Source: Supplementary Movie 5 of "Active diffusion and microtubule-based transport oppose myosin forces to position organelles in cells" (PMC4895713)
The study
The authors ask how peroxisomes are positioned and moved inside the long hyphal cells of the fungus Ustilago maydis, using live fluorescence imaging, cytoskeletal drugs, mutants and mathematical modelling.

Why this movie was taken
To watch peroxisomes and microtubules together in living hyphae. Microtubules carry GFP-Tub1 (GFP-tagged tubulin) and peroxisomes carry GFP-SKL (GFP with a peroxisomal targeting signal). Both are GFP, so they are told apart by shape: in the labelled panel the microtubule is a faint line and the peroxisome a compact dark spot. Contrast is inverted, so dark means bright fluorescence. No drug or mutation affecting transport is mentioned for this movie. Two panels are shown side by side, apparently two separate examples (not stated); the labels are on the left panel. The clock at upper right runs from 00.000 to 13.221, read as seconds, about 0.09 s per frame over 143 frames. The scale bar at lower right is marked 3, presumably µm.

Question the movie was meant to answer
How do peroxisomes lying near microtubules move over a few seconds, and how does any movement relate to the position and direction of the microtubule?

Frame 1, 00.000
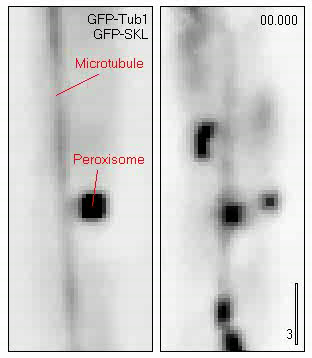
A Ustilago hypha keeps its peroxisomes, small organelles for fatty-acid oxidation and peroxide breakdown, spread along a long cell. Its microtubules run mostly lengthwise and serve as tracks for kinesin-3 and dynein. Earlier work showed that these motors move early endosomes both ways, and that about 5% of peroxisomes make rapid directed runs, towed by an endosome whose motor sits some 0.4 µm ahead (PMC5176036). Thermal motion, cytoplasmic stirring and actin-based forces could also displace them. Endosomes, motors and actin are unlabelled here, so the movie tests whether displacement follows the microtubule axis or wanders in all directions.

The bar is printed 3, but that would make a microtubule about 0.6 µm wide and the hypha over 5 µm. Image grain, blur and step sizes match the study's other movies if it is 1 µm, which I use throughout. The labelled peroxisome then lies about 0.5 µm from its microtubule, probably unbound but within reach of a tether. In the second example, one peroxisome overlaps the faint microtubule and two lie roughly in line with it further along, while an elongated one, perhaps two touching, and a dimmer one sit to either side. Overlap in projection does not prove attachment, and other faint microtubules could be missed.

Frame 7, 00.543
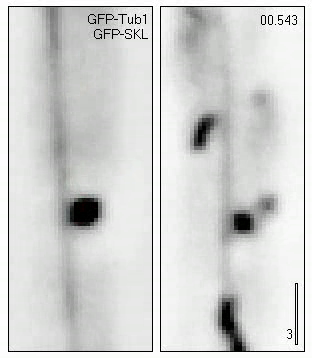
Over this half second the peroxisomes mostly wander, and much of that motion runs across the microtubules. The labelled one jitters back and forth along its microtubule, then in the last two steps shifts sideways toward it, narrowing the gap between its centre and the track from about 0.5 to 0.3 µm. In the second example, the peroxisome that overlapped the microtubule slides off to one side by roughly 0.2 µm, with a smaller displacement along the axis, so that overlap was probably not firm attachment. The elongated one tilts and shifts slightly. A peroxisome riding a microtubule in another movie of this study keeps up about 2 µm/s, which would cover about 1 µm along the track in this time.

Farther along, two peroxisomes become one continuous signal as the lower one's signal extends toward its neighbour. This could be axial movement or elongation, and does not establish fusion. Thermal motion, stirring or actin-based forces could cause the sideways steps; the interval is too short to distinguish them.

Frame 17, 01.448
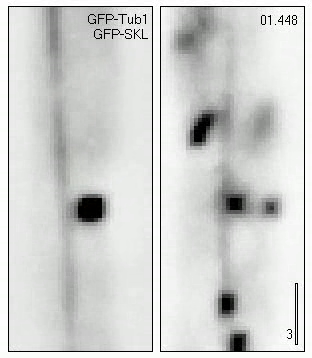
One peroxisome in the second example now shows the first movement with a clear axial bias. It advances about 0.3 µm lengthwise in 0.9 s, in fairly even steps, and its gap from the microtubule closes from about 0.25 to 0.13 µm. The dimmer neighbour beside it barely moves, which argues against bulk flow carrying both. At under 0.4 µm/s it is far slower than the 2 µm/s of a peroxisome towed along a track, so biased wandering or cytoplasmic drag is more plausible than a ride, although a slow or slipping pull cannot be excluded.

The labelled peroxisome moves nearer its microtubule, to a gap of roughly 0.25 µm, then drifts back out to about 0.4 µm, so its earlier approach did not lead to capture. Farther along in the second example, the joined signal resolves into two peroxisomes by about 1.2 s. They were separate at the start, so they probably only touched or overlapped, with no lasting fusion. The elongated peroxisome just tilts in place.

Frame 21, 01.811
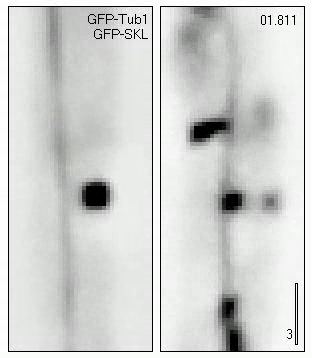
The clearest change is that the elongated peroxisome in the second example reorients. Its end away from the microtubule hardly moves, while the near end swings round over successive frames until it overlaps the faint GFP-Tub1 track. The body turns from steeply oblique to nearly crosswise and looks slightly longer. A pull on one end, perhaps through a motor or endosome meeting the track, would fit, but so would thermal rotation about a tethered end or two touching peroxisomes shifting; contact alone does not show binding.

The labelled peroxisome moves about 0.2 µm lengthwise in 0.36 s, mostly in the last two steps. Its gap from the microtubule widens from about 0.4 to 0.5 µm, so it is not closing on the visible track, and at 0.6 µm/s it is slow for a towed run. An undetected microtubule, cytoplasmic drag or random motion remain possible.

The peroxisome that had advanced lengthwise nearly stalls, although its centre is now within 0.1 µm of its microtubule. Proximity has not produced a sustained run.

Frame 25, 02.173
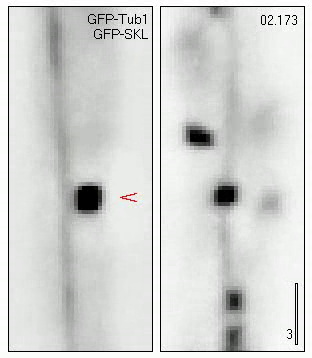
The peroxisome–microtubule contact suggested in the last note does not hold. Within a tenth of a second the near end of the elongated peroxisome in the second example withdraws from the GFP-Tub1 track, and the body then rotates through crosswise to a slight opposite tilt, looking shorter. A firm motor attachment at that end now seems less likely; free rotation, or a weak link that let go, fits better.

The labelled peroxisome, which the authors now mark with an arrowhead, falls back about 0.1 µm in the first step, pauses, and only starts forward again in the last one, so the earlier burst did not become a run. Meanwhile it drifts toward its microtubule, narrowing the gap from about 0.5 to 0.4 µm.

In the second example, the peroxisome nearest the track moves onto it in projection while shifting only about 0.1 µm lengthwise. Farther along, the touching pair separates clearly, further evidence against fusion. These differing directions favour local random agitation, thermal or active, over shared flow.

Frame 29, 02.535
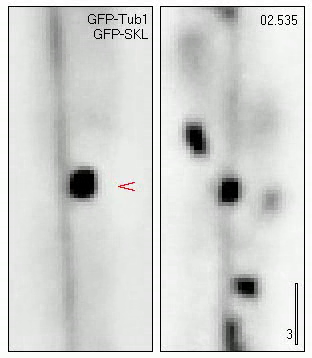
The labelled peroxisome makes a second lengthwise excursion, advancing about 0.24 µm in 0.36 s while drifting steadily toward its microtubule, the gap narrowing from about 0.4 to 0.3 µm. That average, 0.65 µm/s, is only a third of the speed of a towed peroxisome, and the steps are uneven. A slipping pull by an unseen endosome is possible, since a tether could bridge this gap, but drag from passing cargo would do as well.

In the second example, the peroxisome overlapping its microtubule shifts less than 0.1 µm, so overlap again brings no run. By contrast, the one farther along moves roughly 0.25 µm lengthwise and 0.2 µm sideways, leaving the track as it goes. Steps this large need cellular energy: in the study's ATP-depleted hyphae, peroxisomes shift only about 0.01 µm in 0.9 s. The elongated peroxisome keeps rotating nearly in place, from almost crosswise toward lengthwise, with no end on the visible track.

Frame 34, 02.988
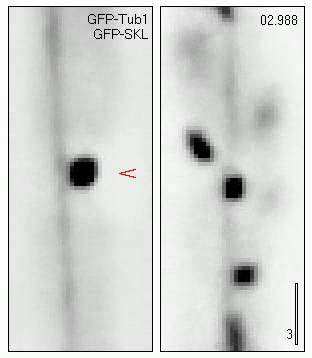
The peroxisomes still shift in short, reversible bouts rather than carried runs. The labelled one gains about 0.2 µm net along its microtubule in 0.45 s, in the same direction as its last excursion, but not continuously. It advances about 0.12 µm, slips back while swinging out to a gap of nearly 0.5 µm, then jumps forward and inward again to about 0.35 µm. That diagonal backtracking argues against steady pulling along the visible track; changing local forces or brief, failed engagements fit better.

In the second example, the peroxisome overlapping the microtubule again hardly moves (about 0.1 µm), while the one farther along, off to the side, drifts about 0.2 µm lengthwise. The elongated one reverses its rotation, its near end swinging toward the track without reaching it.

The dim peroxisome beside the track fades almost away as another dim one, further along the hypha, sharpens. Selective bleaching would not explain both, so they are probably moving through the depth of the hypha, another sign of wandering in all directions.

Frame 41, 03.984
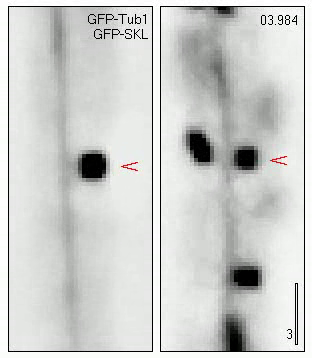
A peroxisome in the second example makes the fastest sustained displacement so far. Having overlapped the GFP-Tub1 track almost motionless for over a second, it covers about 0.55 µm lengthwise in the last 0.36 s, under the authors' arrowhead. The later steps swing sideways, widening the gap from about 0.1 to 0.3 µm. About 1.5 µm/s in one direction is close to the 2 µm/s of a towed peroxisome, and peroxisomes towed by endosomes can lie up to 0.3 µm off the line, so a brief pull by an unseen endosome is a real possibility. Release of a strained link or drag from passing cargo would also fit. Whichever it is, the force is active and directed along the hypha.

The microtubule beyond it bends about 0.13 µm the other way over the same period, while the elongated peroxisome stays put, arguing against shared flow. Whether bending and burst are linked is a guess.

The labelled peroxisome gains about 0.2 µm lengthwise across a 0.45 s gap in the clock, so its path there is unseen. It then slips halfway back, remaining about 0.45 µm off its track.

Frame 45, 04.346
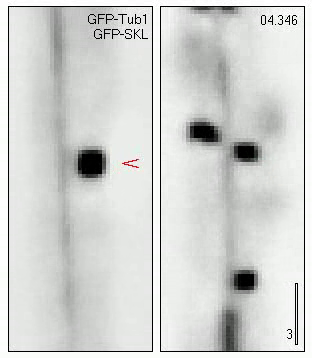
The burst in the second example is over. The peroxisome that had just shot lengthwise shifts only about 0.1 µm, mostly in the first 0.1 s, ends near 0.3 µm from its GFP-Tub1 track, and the authors drop its arrowhead. It was thus a brief pulse of force, not the start of sustained transport; a towing endosome, if there was one, has let go.

The elongated peroxisome across the track, which had stayed put, now moves. It swings within about 0.1 s from steeply oblique to nearly crosswise, bringing one end close to the microtubule, then jumps about 0.16 µm lengthwise in the final step. A brief tug at that end, by an unseen endosome or motor, would fit. However, its earlier contact gave no run, and a local push from the cytoplasm is equally possible. The nearby bent microtubule partly straightens, but a link between the two is only a guess.

The labelled peroxisome moves less than 0.05 µm, still roughly 0.5 µm off its track. One staying still while another jumps shows how intermittent these forces are.

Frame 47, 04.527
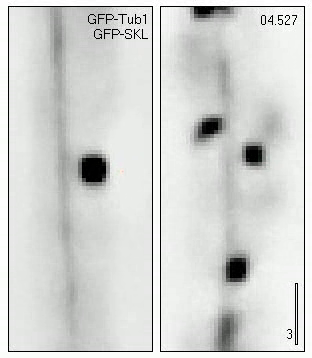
The neighbouring peroxisomes in the second example go separate ways within 0.18 s, so the forces acting on them are local. The one that made the earlier burst swings outward, its gap from the GFP-Tub1 track growing from about 0.3 to 0.4 µm with hardly any net lengthwise shift. The one farther along moves about 0.18 µm lengthwise and 0.13 µm inward, until its edge overlaps the track. Opposite motion beside a shared microtubule rules out simple bulk flow carrying both. The diagonal approach, slower in its second step, looks like a local push or chance encounter, though an unseen endosome could be pulling.

The elongated peroxisome, tilting the other way, continues about 0.1 µm inward, so that its near end meets the track again. Earlier contacts gave no run, so this one is not yet evidence of binding.

The labelled peroxisome slips back about 0.1 µm lengthwise, against its earlier advance, still roughly 0.5 µm off its track.

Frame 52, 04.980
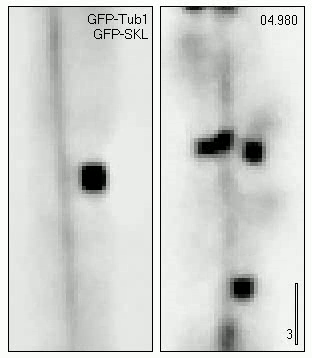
Two peroxisomes lying close to the microtubule in the second example now lurch lengthwise in the same direction, while the one between them, about 0.4 µm off the track, only jitters. The elongated peroxisome, whose near end stays on or beside the GFP-Tub1 track, covers roughly 0.24 µm in the last 0.18 s. The one farther along creeps, then jumps about 0.18 µm in the final step, ending slightly farther from the track. Both touch the speed of a towed peroxisome, 1–2 µm/s, but only for one or two steps, so a brief tug by endosomes moving the same way is possible. A shared jolt through the microtubule would also explain why the distant neighbour stays behind; coincidence cannot be excluded.

The elongated peroxisome also stretches to about 0.7 µm and becomes two-lobed, after its far end faded and returned. This supports two touching or connected peroxisomes, with the far lobe probably having tilted out of focus.

The labelled peroxisome slides back another 0.13 µm lengthwise, still about 0.5 µm from its track.

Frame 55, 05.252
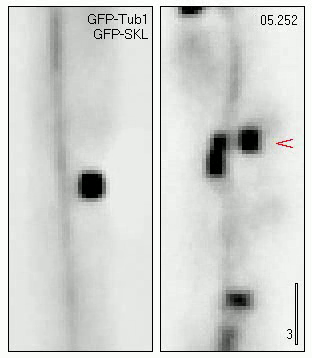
The elongated peroxisome in the second example pivots through roughly 60° in 0.27 s, from nearly crosswise to almost parallel with the hypha. Its far lobe sweeps about 0.4 µm round while its near end shifts only about 0.1 µm. The body bends midway yet stays 0.7–0.8 µm long, which favours two lobes held together by a flexible link over two that merely touch. The pivot suggests restraint near the track, but alignment brings no run.

The GFP-Tub1 microtubule beyond it shifts about 0.15 µm sideways, toward the neighbouring peroxisome the authors now mark. That peroxisome starts almost still, then covers nearly 0.2 µm lengthwise in the last 0.18 s, closing its gap from about 0.4 to 0.3 µm. A bending track may transmit force to nearby organelles, though this is a guess. The one farther along moves about 0.2 µm the opposite way, in fairly steady steps beside its track, while dimming, probably leaving focus. At 0.7 µm/s it is slower than a towed peroxisome.

The labelled peroxisome drops back 0.13 µm, mostly in one step, still about 0.45 µm off its microtubule. It has now lost more than half of the lengthwise gain it had made by 3.6 s.

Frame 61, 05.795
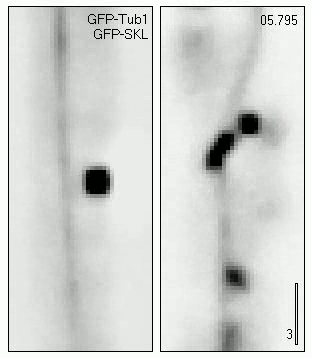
The microtubule in the second example is being bent, and the paired peroxisome turns with it. Beyond the peroxisomes the GFP-Tub1 track swings sideways by about 0.3 µm, mostly within 0.4 s, steadily rather than in jitters. That suggests sustained force, perhaps cortical dynein or motors hauling cargo along it, though neither is visible. The elongated peroxisome, still 0.7–0.8 µm long, tilts roughly 20° to the same side, staying near-parallel to the leaning track. This supports some coupling, but a shared push would look similar.

The marked peroxisome covers about 0.2 µm lengthwise in 0.18 s, roughly half the speed of a towed one, then slows sharply as its arrowhead disappears, even while the microtubule keeps bending. It stays about 0.3 µm off the track, so bending does not simply set its speed. The one farther along moves about 0.35 µm the same way, unevenly, dimming and then sharpening again as it returns toward focus. The peroxisome beyond that hardly moves, which argues against bulk flow.

The labelled peroxisome shifts about 0.1 µm diagonally, still roughly 0.5 µm from its microtubule.

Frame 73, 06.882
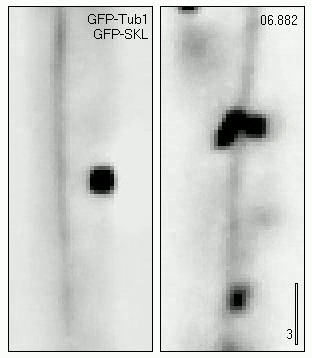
The paired peroxisome in the second example makes contact with its compact neighbour within about 0.2 s, and the two stay joined in projection, bending like a hinged chain across the track. Contact lasting most of a second suggests sticking or confinement, but fusion is unproven. The GFP-Tub1 microtubule straightens meanwhile and shifts about 0.15 µm toward the neighbour's side. The paired peroxisome first tilts further crosswise, then swings steeper again, so its orientation does not simply follow the track, weakening the coupling I suggested last time.

Farther along, one peroxisome drifts about 0.35 µm lengthwise in 1.1 s, its gap from the track widening to roughly 0.4 µm before closing to 0.1 µm; at this speed it wanders rather than rides. The one beyond it moves the same way, mostly late, so local drag may act on both.

The labelled peroxisome shifts only about 0.1 µm, mainly sideways. Its microtubule moves the other way, widening their gap to about 0.65 µm: the track is mobile too.

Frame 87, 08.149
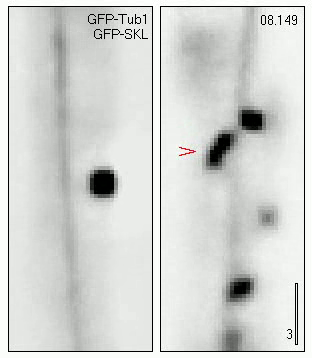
The contact between the paired peroxisome and its compact neighbour in the second example comes apart, so it was temporary and probably not fusion. They stay joined, bending, until about 7.7 s. By 7.97 s only a faint bridge remains, and then the paired one, marked by the authors, moves about 0.2 µm lengthwise in 0.18 s while the neighbour barely shifts. At about 1 µm/s that lurch is half the speed of a towed peroxisome, and it carries the organelle off the GFP-Tub1 track, its centre about 0.2 µm to the side. A local pull, possibly by unseen cargo, or release from a sticky contact would fit; shared flow would not.

Farther along, one peroxisome creeps about 0.2 µm the opposite way while its long axis tilts back and forth, which looks more like tumbling than steady haulage. The dim one beside the track sharpens almost in place, probably rising into focus.

The labelled peroxisome moves only about 0.05 µm. Its microtubule swings slightly toward it, narrowing the gap to roughly 0.6 µm: here the track moves more than the organelle.

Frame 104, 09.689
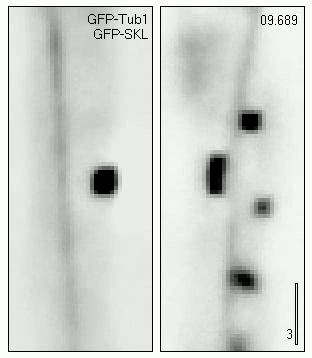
The paired peroxisome in the second example gets its strongest lengthwise displacement here, still in pulses rather than a steady run. It barely advances for 0.5 s while rotating from oblique toward the hyphal axis. It then jumps about 0.3 µm in 0.27 s, slips back a little, regains about 0.15 µm and slows. That jump, a little over 1 µm/s, is no faster than a towed peroxisome, so a brief pull by an endosome on this or an unseen track is possible. Its centre swings to about 0.4 µm from the GFP-Tub1 track and returns to about 0.3 µm, so alignment with the microtubule is not attachment, and a push through the cytoplasm would fit as well.

Its former neighbour stays nearly put, confirming full separation. The two farther along shift about 0.15 µm the other way, unevenly, one tumbling and the other dimming then sharpening as it probably leaves and re-enters focus. Local forces, not shared flow, are at work.

The labelled peroxisome moves only about 0.05 µm. Its microtubule drifts away, widening the gap to nearly 0.7 µm.

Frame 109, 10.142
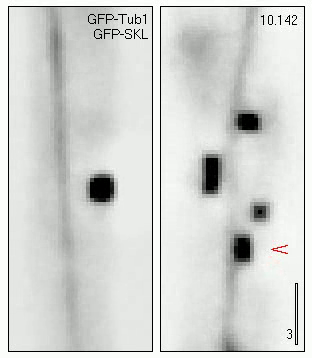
The tumbling peroxisome in the second example now makes the most track-parallel dash so far. For the first 0.18 s it hardly translates, but sharpens and turns from crosswise toward the hyphal axis. It then covers about 0.5 µm lengthwise in 0.27 s, with its centre 0.15–0.2 µm from the GFP-Tub1 track and its near edge overlapping it in projection. Turning before moving, then travelling along its long axis, fits a pull on one end, perhaps by an endosome on this microtubule. The average of about 1.8 µm/s is close to the 2 µm/s of a towed peroxisome in this fungus, and the distance from the track also matches. Release of a strained tether or a strong local push is still possible, and the interval ends before showing whether it continues.

The dimmer peroxisome ahead shifts about 0.1 µm the opposite way, and the compact one beyond barely moves, arguing against shared flow. The paired peroxisome only drifts slightly away from the track.

The labelled peroxisome moves about 0.1 µm lengthwise, still about 0.6 µm from its microtubule.

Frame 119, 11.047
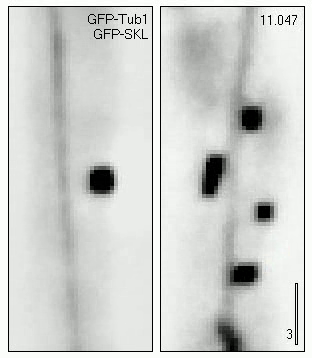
The peroxisome that dashed along its track in the second example reverses and retraces most of its path. It first continues about 0.15 µm toward the dimmer neighbour ahead, nearly touching it by 10.4 s, then travels back nearly 0.6 µm in 0.63 s without a backward step. Its centre stays roughly 0.15–0.2 µm from the GFP-Tub1 track for most of the return, with its long axis near-parallel and its near edge overlapping. The return averages 0.9 µm/s, half the speed of the dash out. An endosome running the other way could pull it, since endosomes in this fungus move in both directions, but recoil of a stretched tether would also reverse it. In the last 0.18 s it turns nearly crosswise, one end still at the track.

The peroxisome beyond it, until now mostly a blurred signal at the edge of view, sharpens into an elongated body and approaches from the opposite direction. The other neighbours shift only about 0.1 µm or tilt, so shared flow is unlikely.

The labelled peroxisome shifts about 0.13 µm lengthwise, still about 0.6 µm from its microtubule.

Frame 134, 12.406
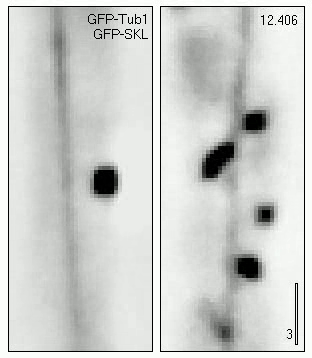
The track-parallel movement ends within this interval. The peroxisome that had been travelling back beside its GFP-Tub1 track turns from crosswise toward lengthwise, reverses by about 0.25 µm within 0.4 s, then slips more than halfway back and only rocks, although one edge still overlaps the track. A lost motor link or recoil would both fit, and continued contact again yields no transport.

The paired peroxisome in the second example moves about 0.2 µm lengthwise, mostly from 11.23 to 11.77 s. It then nearly stalls as it swings from near-parallel to about 45° and bends, its near end meeting the microtubule. Here contact follows the advance, so a pull through that contact did not cause it.

The compact neighbour ahead creeps the same way, then reverses about 0.2 µm while moving outward late. The elongated one that had been approaching from the far end stops and fades, probably leaving focus.

The labelled peroxisome and its microtubule both shift slightly to the same side, keeping their gap near 0.6 µm; slight shared drift would explain this.

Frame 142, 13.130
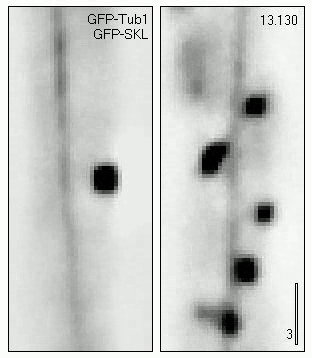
The most persistent movement now belongs to the compact peroxisome next to the paired one. It advances about 0.27 µm lengthwise from 12.5 to 13.04 s, in fairly even steps, then slips back slightly. At roughly 0.5 µm/s this is a quarter of the speed of a towed peroxisome. Its centre stays about 0.3 µm from the GFP-Tub1 track, whose far part shifts about 0.1 µm sideways, so drag from the moving track or passing cargo fits better than carriage along that microtubule.

The paired peroxisome rocks with its near end at or beside the track and moves less than 0.1 µm: contact again brings no run. The elongated one at the far end sharpens at its near end, probably returning to focus, and jumps about 0.15 µm lengthwise in the last step while its fainter end swings crosswise.

The labelled peroxisome is almost still, about 0.6 µm from its microtubule. As the recording nears its end, displacements remain short, local and reversible, fitting active agitation with occasional brief pulls better than sustained carriage.

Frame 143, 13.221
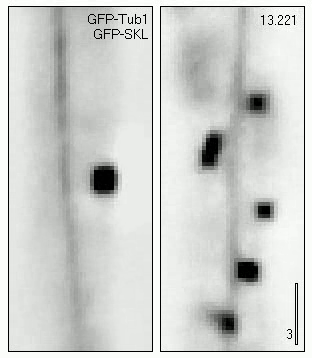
The paired peroxisome in the second example lets go of its last apparent contact with the microtubule as the recording ends. In one 0.09 s step it shifts about 0.1 µm lengthwise, turns more nearly parallel to the hypha, and opens a gap of about 0.1 µm between its near end and the GFP-Tub1 track. One step says little about its cause, but moving forward while leaving contact is not evidence of a ride.

The compact neighbour shifts less than 0.1 µm the same way and dims, probably leaving focus, and the next one hardly moves. The peroxisome overlapping the track hardly moves either, and the labelled one stays about 0.6 µm from its microtubule.

Over 13 s, no sustained carriage along a visible microtubule appeared, unlike the 5 µm run of a towed peroxisome in another movie of this study. Brief bursts in either direction, many with sideways drift, fit actively stirred cytoplasm, perhaps driven by passing endosomes or other motor cargo, with the fastest bursts possibly momentary pulls. Imaging endosomes together with peroxisomes, or removing motors, would separate the two.

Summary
*Ustilago* hyphae use lengthwise microtubules as tracks for motors carrying early endosomes. Other work shows that about 5% of peroxisomes make rapid runs by hitchhiking on these endosomes (PMC5176036). Here, peroxisomes mostly jittered, tumbled and made short bursts in both directions. Distances assume that the bar, printed 3, is really 1 µm, because organelle blur, microtubule width and step sizes then match the study's other movies. The labelled peroxisome advanced about 0.8 µm lengthwise by 3.6 s, fell back about 0.45 µm by 5.25 s, then almost stopped. Its distance from its microtubule ranged from about 0.3 µm early to 0.65 µm late.

In the second example, one peroxisome overlapped the track with little movement, then shot about 0.55 µm lengthwise while moving off it (3.6–4.0 s). Another dashed about 0.65 µm beside its track and came back (9.9–11.0 s). A two-lobed peroxisome touched and left the track repeatedly, and joined then parted from a neighbour (about 6–8 s). The microtubules themselves bent and shifted. Neighbours often moved in opposite directions, so simple bulk flow is unlikely. Local active agitation fits better.

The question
The movie answers this partly. Peroxisomes near microtubules move in short, irregular, reversible bouts with a lengthwise bias: over 0.9 s the typical displacement is 0.15–0.2 µm along the hypha and 0.06–0.09 µm across it. The bouts the authors mark with arrowheads are mainly lengthwise, mostly with the centre 0.15–0.5 µm off the microtubule. Overlap with the track neither guaranteed movement (2.5–3.6 s) nor was required for it. The fastest bursts reached 1.5–1.8 µm/s for about 0.3 s. In the study's Movie 2 a peroxisome ran 5 µm at 2.2 µm/s with its centre 0.1–0.3 µm off the line, so speed and distance alone do not exclude a momentary pull; what is missing here is persistence.

The study's drug movie adds what this one cannot: peroxisomes move less after benomyl, which removes microtubules, and almost stop after CCCP, which depletes ATP. So most of this wandering is active, not thermal, and depends partly on microtubules. A review by the senior author attributes it to endosomes stirring the cytoplasm (PMC5176036). Endosomes, motors and actin are unlabelled here, faint microtubules could be missed, and part of the lengthwise bias could reflect confinement in a narrow cell.

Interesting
The labelled peroxisome made average lengthwise steps of about 0.04 µm while within 0.6 µm of its microtubule, and 0.015 µm beyond that. Agitation might weaken away from tracks carrying cargo. Confidence is low: this is one organelle, and all the distant points come late. Tracking many peroxisomes with labelled microtubules and endosomes, with and without kinesin-3 or dynein activity, would test it.

The two-lobed peroxisome, about 0.7 µm long, bent yet held together while swinging. It may be dividing, or two tethered organelles. Confidence is moderate that the lobes are linked, low about how. Bleaching one lobe would test for a shared interior; a membrane marker and a dynamin-related mutant would test for division.

The microtubule in the second example swung about 0.3 µm sideways (5.3–5.6 s), and the two-lobed peroxisome tilted the same way. Bending tracks may push nearby organelles. Confidence is high for the bending, low for the push, since later motion did not match. Two-colour imaging after dynein inhibition would help.

